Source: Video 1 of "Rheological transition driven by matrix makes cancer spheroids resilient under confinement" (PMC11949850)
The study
The authues grow floating multicellular clusters (spheroids) from ovarian cancer cells and push them through a narrow microfluidic channel meant to mimic confined spaces of the peritoneal cavity. They compare two forms: moruloids, which are mulberry-like and have no lumen, and blastuloids, which have a lumen and an outer extracellular matrix coat.

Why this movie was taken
It is the example of an untreated moruloid from the human line OVCAR-3; moruloids were harvested after 24-48 h in suspension culture. Single panel, greyscale transmitted-light view with no fluorescent marker. The straight lines are the walls of the PDMS device: a narrow channel in the middle with a wider space on each side. The spheroid starts on the right. Liquid was drawn through by a pump at 1,000 µl/h. The methods give high-speed recording at 1,000 frames per second and 1 pixel = 1 µm; whether this file keeps every recorded frame and the original scale is not stated. No clock or scale bar is printed.

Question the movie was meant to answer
What happens to the shape of a moruloid, and to its cells, as it meets and moves through a narrow channel?

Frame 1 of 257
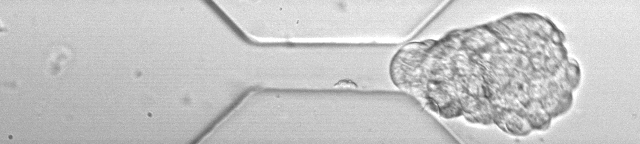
An OVCAR-3 moruloid is a solid cluster of ovarian cancer cells. In epithelial cancer clusters like this, cadherin-based junctions generally hold neighbours together, while each cell's actomyosin cortex resists deformation and pulls it back toward a rounded shape. Clusters of this kind float in peritoneal fluid and may be forced into tight spaces. Here the pump supplies the driving force, so the cells need not crawl. The experiment asks whether the cluster passes by stretching its cells, by letting them slip past one another, or by coming apart, and whether it recovers afterwards.

The moruloid is caught rushing into the funnel: its interior is smeared along one oblique direction while the channel walls stay sharp, so the streaks are motion during the exposure and not aligned cells. Its rear is more than twice as wide as the channel, with individual cells bulging from the edge to give the mulberry outline. Its front tapers between the converging walls, and a smooth, rounded cap of one or a few cells protrudes into the mouth, nearly filling it. This taper is probably pressure-driven deformation, although the resting shape was not filmed. The interior is packed with cells and shows no lumen, as expected for a moruloid. No cells have visibly detached from the cluster, and a small patch of material already lies on the channel wall ahead of it.

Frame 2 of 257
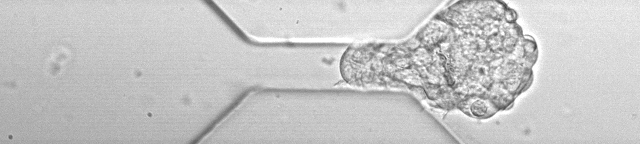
The moruloid is feeding cells from its wide rear into the channel, where they form a blunt, multicellular tongue that fills the width between the walls. The front has advanced by about one channel width and the rear has followed by nearly as much, so the cluster is being drawn in as a connected body rather than only stretched at its tip. Suction and flow supply the force, while cell-cell adhesion probably carries the pull back to the rear. No cells have visibly broken away.

The rear stays broad and lobed, with rounded cells at its free edge, so the strongest narrowing is at the funnel. The round cell at the side margin, the dark crease, a dark spot between them and a clear, thin-edged cap on a rear cell, possibly a bleb, can all be found in both frames in the same order. The rear swings several degrees toward one funnel wall as it moves, probably because the cluster met the two walls unevenly. Rear cells therefore keep their neighbours even through this fast step, while cells in the throat cannot be followed.

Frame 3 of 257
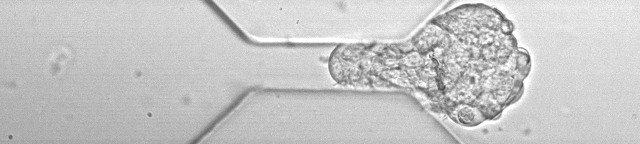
The moruloid keeps moving into the channel, with its broad rear turning slightly as it feeds in. The front gains about a quarter of a channel width, less than in the previous step, so entry has slowed if the frames are evenly spaced. The rear edge follows by somewhat less, lengthening the cluster slightly.

The large round cell at the rear margin, the dark crease near the funnel and a dark spot between them all shift toward the channel and the funnel wall opposite the one the rear had swung to, keeping nearly the same spacing while rotating several degrees together. The cluster thus rocks back as it seats in the funnel, and its rear moves almost as a solid block with no neighbour exchange visible there, probably because adhesion holds its cells together under uneven wall contact. The round body, in a clear space beneath a thin outer edge, keeps its shape; it may be a rounded cell enclosed by a neighbour. Deformation is probably concentrated at the funnel throat, where cell outlines remain unclear.

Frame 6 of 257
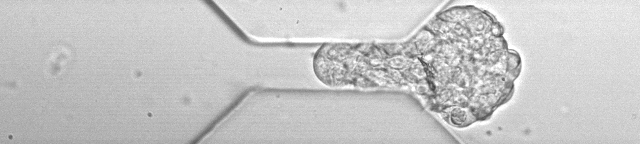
The moruloid is creeping into the channel ever more slowly, as a viscoelastic tissue does once its quick elastic give is used up. The front gains about a third of a channel width overall, with each step roughly two-thirds of the one before. Rising wall friction or weakening suction could also slow it. If frames are 1 ms apart, this is passive mechanics, too fast for active cortical remodelling.

The deformation now localises to the throat, supporting the earlier guess. The almond-shaped cell in the tongue keeps pace with the front, while the rear margin moves only about 60% as far, so tissue between them is stretching. The dark crease tilts as its central end outruns the end near the funnel wall, suggesting shear from wall drag, added to slight rotation. Rear cells keep their neighbours and the clear cap is unchanged, so there is no sign of bleb growth. I see no clear neighbour exchange or detachment.

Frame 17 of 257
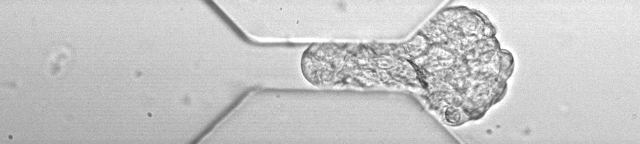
The moruloid has shifted from quick entry to slow creep, as a cohesive, viscoelastic tissue would under sustained suction. Its front gains only about a quarter of a channel width over these 11 frames. The speed falls to roughly a third within the first five or six frames, then keeps easing down more gently and begins to level off at a small rate instead of stopping. This suggests that, with the fast elastic give largely spent, the cells are yielding slowly, through viscous deformation or slight slipping at junctions. Wall friction probably also limits the speed.

The stretch still concentrates at the throat. The almond-shaped cell keeps pace with the front, while the rear margin moves about 60% as far and the cluster lengthens by a few percent. The dark crease leans further because its central end outruns the end near the wall, which fits continued wall drag. The rounded cell beside the funnel wall lags but is carried inward. Rear cells, including the unchanged clear-capped one, keep their neighbours, so adhesion is holding, and none has visibly detached.

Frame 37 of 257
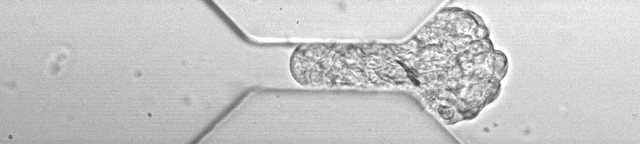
The moruloid has settled into steady creep. Its front advances about a quarter of a channel width over these 20 frames, at a nearly constant rate. Tissue that only stretched elastically should slow to a stop under constant load, so this suggests viscous-like yielding, probably in the cytoplasm and cortex and perhaps with slight slip at junctions. Other spheroids held at a fixed aspiration pressure also keep creeping after their quick elastic stretch, though over many seconds (PMC10045894). The load is not recorded here, however, and suction may build while the cluster plugs the channel, which would also keep an elastic cluster moving. Wall friction may help set the pace.

The rear margin moves only about half as far as the front, and the cluster lengthens by 2-3%, so the narrowing tissue is still being drawn out. The dark crease passes further into the throat and leans more as its central end outruns its wall-side end, consistent with continued shear. The rounded cell by the funnel wall slides inward along it and looks slightly flattened, perhaps by compression. Rear surface cells keep their neighbours and the clear cap is unchanged, so adhesion holds there; slip within the crowded throat cannot be excluded.

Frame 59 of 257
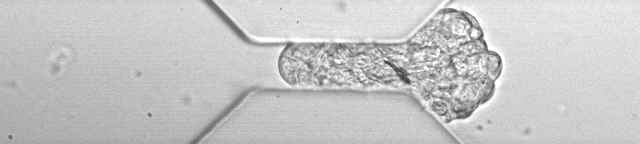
The moruloid is still yielding at a near-constant rate, with no sign of either jamming or sudden release. Its front gains about another quarter of a channel width over 22 frames, matching the previous interval's pace, so the steady creep holds up. Viscous-like yielding against a roughly constant suction, with wall drag, remains the simplest explanation.

The rear reservoir is being drained into the tongue: the rear margin follows only about half as far as the front, the rear narrows by a few percent, and the cluster lengthens by nearly 3%. The dark crease now lies mostly inside the throat, and its central end still slightly outruns its wall-side end, consistent with continued shear. The rounded cell by the funnel wall slides inward with the mass.

The rear cells and the nearby dark spot largely keep their arrangement, and the clear-capped cell stays about the same size. Junctions are therefore probably transmitting the pull without detachment or visible neighbour exchange there; the throat remains unresolved.

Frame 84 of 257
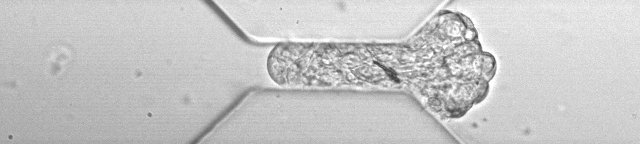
The moruloid keeps flowing slowly into the channel, and its deformation is now confined more clearly to the funnel. The front gains about another quarter of a channel width over 25 frames, roughly 15% slower than before, so the creep is gradually losing speed. More of the cluster now rubs on the channel walls, and tissue at the funnel may be stiffening as it is stretched; either could explain the slowing. The rear margin moves about half as far, so the cluster lengthens by 2-3% while its broad rear narrows by about 4%.

The dark crease, now wholly inside the channel, travels almost as far as the front with little further tilt. Tissue that has passed the throat therefore seems to slide as a plug, while upstream cells are still being squeezed and drawn out. Faint boundaries fan from the throat into the rear, suggesting that cells there are aligned with the pull. The rounded cell by the funnel wall slides inward and its outline looks smaller, through compression, rotation or a focus shift.

The clear-capped cell and adjacent dark spot move together, so adhesion probably still holds rear neighbours in place.

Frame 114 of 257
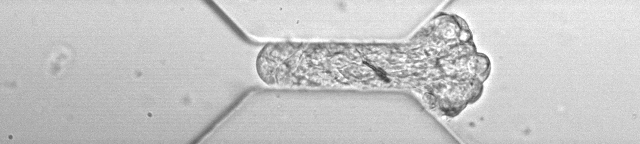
The moruloid is still creeping and still losing speed, and its leading cells have now reached the far end of the channel. The front gains a little under a quarter of a channel width over 30 frames, about 20% slower than before, without a jump or stall. Its smooth cap stays rounded and has not yet spread, as the walls are only just beginning to diverge around it.

The dark crease advances as far as the front with no visible change in length or tilt, strengthening the idea that tissue inside the channel slides as a plug. The rear margin moves only about half as far, so cells at the funnel are still being drawn out while the cluster lengthens by 2-3%. Slow yielding there, with growing wall drag on a longer plug, probably limits the pace.

The rear cells, clear round body and dark spot move inward in the same arrangement, so junctions probably still hold there; slip deeper in the throat remains possible.

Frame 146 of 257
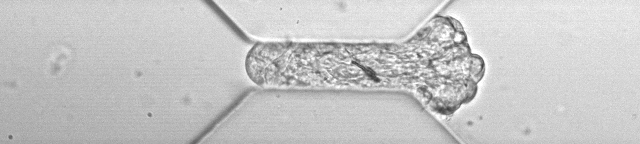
The moruloid is beginning to emerge from the channel while its rear is still being squeezed in. The front advances by another quarter of a channel width over 32 frames, smoothly and at nearly the same or slightly slower pace. Its leading cells now protrude just past the exit corners but keep a rounded cap no wider than the channel, so neither shape recovery nor shedding of cells is visible yet.

The dark crease keeps its tilt and moves almost as far as the front, again fitting a sliding plug. The rear margin moves only a little over half as far, the rear narrows by about 5% and the cluster lengthens by about 2%. Because tissue already spans the whole channel, wall contact there can hardly grow further; slow yielding at the funnel probably now limits the pace, though drag still contributes.

An elongated cell outline becomes clearer against one funnel wall, through flattening or a focus shift. The clear body and rear lobe move inward together, without visible neighbour exchange.

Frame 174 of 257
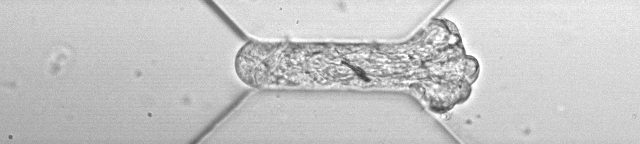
The moruloid keeps extruding without yet recovering its shape. Its front gains just over a fifth of a channel width in 28 frames, matching the previous pace, so the slight slowing has levelled off. Losing wall contact at the tip has not released the cluster: most of its body is still confined, and slow yielding at the funnel probably still sets the rate. The exposed leading cells form a fuller rounded cap but have barely widened, and none is shed.

The dark crease keeps pace with the front at the same tilt, so the plug still slides as a unit. The rear margin moves a little over half as far, narrowing by about 4% as the cluster lengthens by nearly 2%. Along one funnel wall, a curved boundary beside the elongated cell becomes more distinct, suggesting cells are drawn out along the wall, though focus may contribute. The clear-capped cell, bright vacuole-like body and dark spot keep their arrangement, so rear junctions probably hold.

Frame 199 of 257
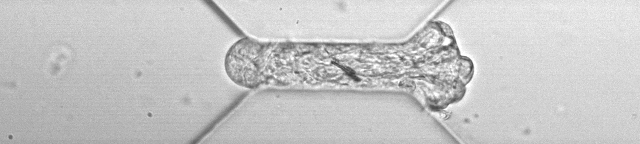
The moruloid's leading cells are starting to spread sideways as they clear the channel, the first hint of release from confinement. The exposed cap has become bulb-like and slightly wider than the channel. Elastic recoil of the squeezed cells or cortical tension rounding the cap could explain this; the change is still small.

The front gains about a fifth of a channel width in 25 frames, at the previous pace or marginally faster. The dark crease keeps up at the same tilt, so the confined plug still slides together. The rear margin moves a little over half as far and the rear narrows by about 5%, so yielding continues at the funnel. There, the curled cell outline beside one wall moves inward almost as far as the front, outrunning the rear cells and locating the stretch between them.

The clear-capped cell, dark spot and vacuole-like body move together, though the last becomes more pointed, perhaps through local strain or focus. No cell visibly detaches.

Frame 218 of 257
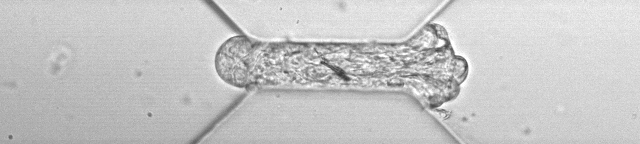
The moruloid is now speeding up modestly as the reservoir of cells still to be squeezed shrinks. Its front gains another fifth of a channel width in only 19 frames, roughly a quarter to a third faster than before, but smoothly and without sudden release. With less tissue yielding at the funnel and leading cells free of the walls, resistance has probably fallen; stronger suction could look the same.

At one exit corner a small rounded lobe begins to bulge from the cluster's edge just behind the cap, partway through the interval. It may be a surface cell rounding up as the wall releases it, or a bleb pushed out by pressure. The exposed cap is slightly wider than the channel, continuing its gradual rounding. Tissue in the channel now moves slightly further than the tip, a first hint that the released part is shortening. The rear margin moves a little over half as far as the front, narrowing by 5-8% as the cluster lengthens by nearly 2%.

The curled cell outline beside the wall keeps pace with the front and flattens as it enters the channel, suggesting squeezing and shear at the corner. The clear-capped cell and vacuole-like body keep their arrangement, so rear junctions probably hold. The tiny wisp uncovered at the funnel wall lies where one was already seen as the cluster entered, so it is probably wall debris rather than shed material.

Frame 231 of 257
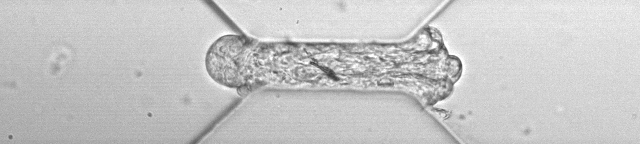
The moruloid is accelerating smoothly as its unsqueezed rear shrinks. Its front gains about another fifth of a channel width in only 13 frames, roughly 40-50% faster than before. With fewer cells left to deform at the funnel and more free of wall contact, resistance has probably fallen under similar suction, though a change in suction cannot be excluded.

The dark crease and the flattened outline by the wall travel together, so the confined tissue still slides as a plug, but both now outrun the front by roughly 10%. The emerged part is therefore being fed faster than its tip advances, so it shortens along the channel axis as the walls let go, an early, partial shape recovery. The rear margin moves only a little over half as far as the plug and narrows by about 8%, so cells at the funnel are still being drawn out; the cluster as a whole lengthens by about 1-2%.

At one exit corner, the small rounded lobe behind the leading cap grows clearer and protrudes further. It is probably a surface cell rounding up as the wall releases it, but could be a bleb. The cap itself barely widens. The clear-capped cell and vacuole-like body keep their arrangement, and no cell detaches.

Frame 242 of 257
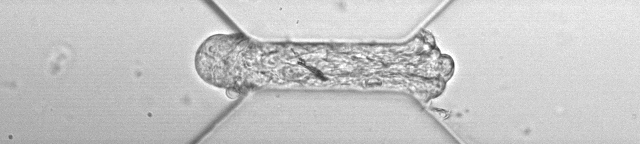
The moruloid keeps accelerating as its unsqueezed reservoir empties. The front gains another fifth of a channel width in 11 frames, somewhat faster than before. The rear margin moves about 70% as far as the front and the cluster lengthens by only about 1%, but this is a balance of two changes. Tissue in the channel moves as one plug about 12% further than the tip, so the released part is shortening, while the rear moves only a little over 60% as far as the plug, so cells at the funnel are still being drawn out. Recovery at the exit thus partly offsets stretching at the entrance.

The remaining rear still narrows as its cells converge along the funnel walls. The pale rounded cell by one corner flattens and fades into the throat, and the vacuole-like body shrinks, through squeezing or focus shift. Beside the clear-capped cell, a small bright lobe becomes rounder and more distinct, perhaps a surface cell pushed outward by crowding, or a bleb. These neighbours keep their order, so junctions probably hold.

At the exit, the cap barely widens and the small lobe travels with it, still attached. The wisp stays at the wall.

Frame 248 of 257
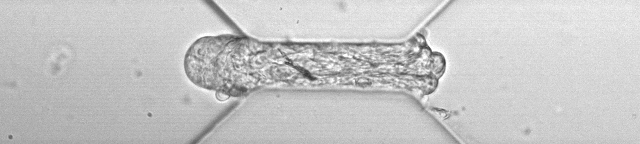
The moruloid is nearing release, and its acceleration has steepened: the front gains about a fifth of a channel width in only 6 frames, almost twice the previous pace, and its speed about doubles again within the interval. With few cells left to squeeze at the entrance, resistance is probably collapsing, though rising suction could add to it. The rear margin moves about 80% as far as the front, and the cluster lengthens by only about 1%. The dark crease and the rest of the confined tissue move together but 12-15% further than the tip, so the plug is still being drawn out of the rear while the released part shortens.

The last rear cells converge along the funnel walls while keeping their order. The clear-capped cell and the small lobe beside it stay rounded, with deeper clefts around them, probably because neighbours are drawn in faster. Faint pale lobes appear behind the rear cells at both walls; they may be blebs, trailing membrane or out-of-focus cell edges.

At the exit, cells behind the cap swell past the channel's width as a collar, a modest shape recovery that fits the shortening there. The small lobe stays attached, and no whole cell visibly detaches.

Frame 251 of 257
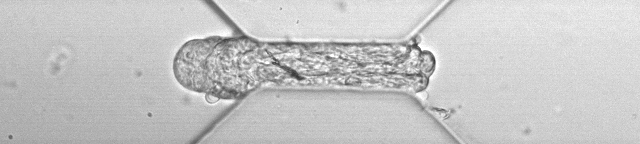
The moruloid is now breaking free and keeps speeding up. Its front gains just over a fifth of a channel width in only 3 frames, about twice the previous pace, and the rear margin moves roughly 90% as far. The cluster's length hardly changes because two movements nearly cancel: tissue in the channel runs about a fifth further than the tip, shortening the released part, while the rear moves about 80% as far as that plug, so the last cells at the funnel are still being drawn out. Falling resistance under similar suction probably explains the surge.

The last rear cells are being wedged into the throat. Those at one corner are crushed into a narrow dark fold, while the clear-capped cell stays rounded near mid-channel, where there is no wall to squeeze it. At the opposite corner, the pale lobe enlarges, its outer edge staying put as its neighbours advance. This favours a bleb filled by squeezed cytoplasm, though trailing membrane or a newly exposed lobe is possible.

At the exit, more cells swell past the channel's width, extending the modest shape recovery. The small lobe stays attached, and no whole cell visibly detaches.

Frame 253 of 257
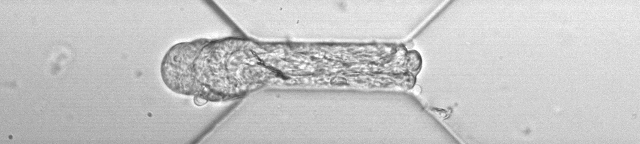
The moruloid has passed from being drawn out to sliding free. Its front gains about a quarter of a channel width in just 2 frames, roughly two-thirds faster than before, and the rear margin now moves at least as far. The cluster therefore stops lengthening. With the last wide tissue through the funnel, little work is left in squeezing cells, so remaining wall drag is probably the main resistance to similar suction. The rear now moves about 90% as far as the tissue in the channel, so little drawing-out remains.

The dark crease, with the rest of the plug, outruns the front by about a fifth, so confined tissue is still feeding into the emerged part faster than its tip advances. That fits cells shortening and widening as the walls release them, a partial shape recovery; the bulge behind the cap is about 30% wider than the channel.

At the rear, the crushed corner cells slip into the channel while the clear-capped cell stays rounded. Both pale lobes lag and then follow, showing they are still tethered, which fits blebs or trailing membrane rather than shed cells.

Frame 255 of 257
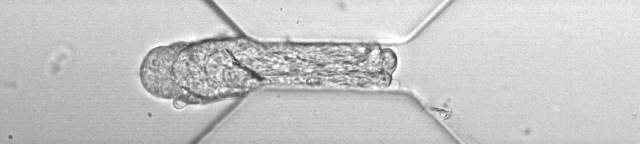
The moruloid is now recoiling lengthwise as it slides free. Its front gains over two-fifths of a channel width in 2 frames, nearly twice the previous pace, while the rear and dark crease move about 15% further than the front. The cluster has therefore gone from steady length to shortening by about 1%. The rear and crease keep their spacing, so confined tissue still slides as a plug; the shortening lies in the released part, between the crease and the cap. Elastic recoil of squeezed cells there is likely, perhaps helped by flow pushing from behind.

The last rear cells are now fully inside the channel. Their interior stays streaked lengthwise, fitting cells still drawn out, while the clear-capped cell remains rounded and joined to its neighbour. One pale lobe disappears at its corner, retracted, dragged out of view or lost; the other follows as a thin-edged sphere, as a tethered bleb would. A tiny speck remains on the wall nearby, but no whole cell detaches.

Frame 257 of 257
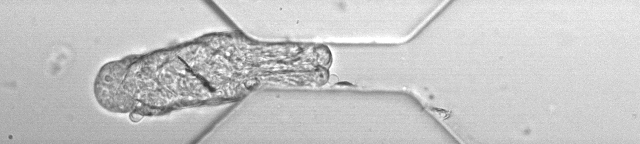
The moruloid is recoiling strongly as it shoots out. Its front gains about one channel width in 2 frames and its rear about 1.4, both accelerating, so the cluster shortens by 7-8%, mostly in the last step. Most shortening is now behind the dark crease, so the earlier picture of a sliding plug no longer holds there.

Tissue leaving the channel swells to about a third wider than it, and the streaks give way to rounder cell outlines; beside the exit corner, a flattened oval body also becomes rounder. Cells still inside remain drawn out. Such fast recovery suggests stored elastic strain in cortex and cytoplasm, probably aided by flow pushing from behind. The emerged part also swings sideways.

The clear, thin-edged front lobe now looks more like a bleb than a surface cell. It and the rear sphere stay attached. The flat dark patch uncovered on the wall behind lies where a patch of the same length was seen before the cluster entered, so it was hidden rather than shed, and no whole cell clearly detaches. Recording ends with about a third still confined, so final recovery is unseen.

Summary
The moruloid behaves as a cohesive, viscoelastic tissue. Suction supplies the force, adhesion probably carries it between cells, and the cells probably yield slowly while storing some elastic strain. If the file keeps 1,000 frames per second, the movie lasts about 0.26 s, too short for much active remodelling. OVCAR-3 moruloid cells are known to rearrange by their own motility (PMC8358442), but that would hardly act in this time.

At frame 1 the cluster is already moving fast, and its rear is about 2.5 times the channel's width. Entry is quick over the first few frames, then becomes creep that slows until about frames 110-130. Cells are drawn out at the funnel while tissue inside slides as a plug. The leading cells reach the exit near frame 114. Motion quickens gently from about frame 180, clearly from about 210 as the unsqueezed rear shrinks, then surges from about 245. The cluster lengthens by roughly a third by frame 242. From about frame 218 the plug outruns the tip by 10-20%, so the released part is already shortening and widening while cells at the entrance are still being stretched. The rear is inside the channel by frame 255. By frame 257 the cluster has shortened 7-8% and the emerged part is about a third wider than the channel, with about a third still confined.

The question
The movie answers this partly. The shape change is clear: the moruloid becomes a long plug without fragmenting (frames 1, 37, 174, 242), then shortens and widens as it leaves, locally from about frame 218 and as a whole in frames 251-257. Cells at the funnel and behind it become aligned and drawn out (frames 174, 242), and rounder outlines return in released tissue (frame 257). Rear surface cells largely keep their neighbours, and no whole cell visibly detaches. The wall patch uncovered at the end is already there in frame 1, and the wisp at the funnel wall in frames 2-3, so neither is evidence of shedding. Neighbour exchange inside the throat cannot be resolved, and final recovery, survival and the resting shape were not filmed.

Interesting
1. Clear, thin-edged lobes appear at the exit corner (from about frame 210) and at the rear (from about frame 246). They may be blebs forced out by pressure where cortex detaches from membrane; in mesenchymal stem cells and their cartilage-like progeny, aspiration pressures of 0.15-0.71 kPa do this (PMC4255193). Moderately sure. Test with membrane and F-actin labels, and by varying suction or inhibiting myosin.

2. Creep gives way to a surge, with front speed rising more than 50-fold between mid-movie and the last frames. Resistance may lie mainly in deforming cells at the funnel rather than in wall drag, but suction could also build while the cluster plugs the channel. Fairly sure of the kinetics, less of the cause. Test by recording pressure, coating walls to change friction, and weakening cadherin or actomyosin.

3. The dark crease persists throughout and looks longer and straighter after release (frame 257). It could be a cleft between subgroups of cells, a weak plane that opens under strain, or an embedded fibre. Unsure. Test with three-dimensional imaging of membranes, E-cadherin and matrix before and after transit.

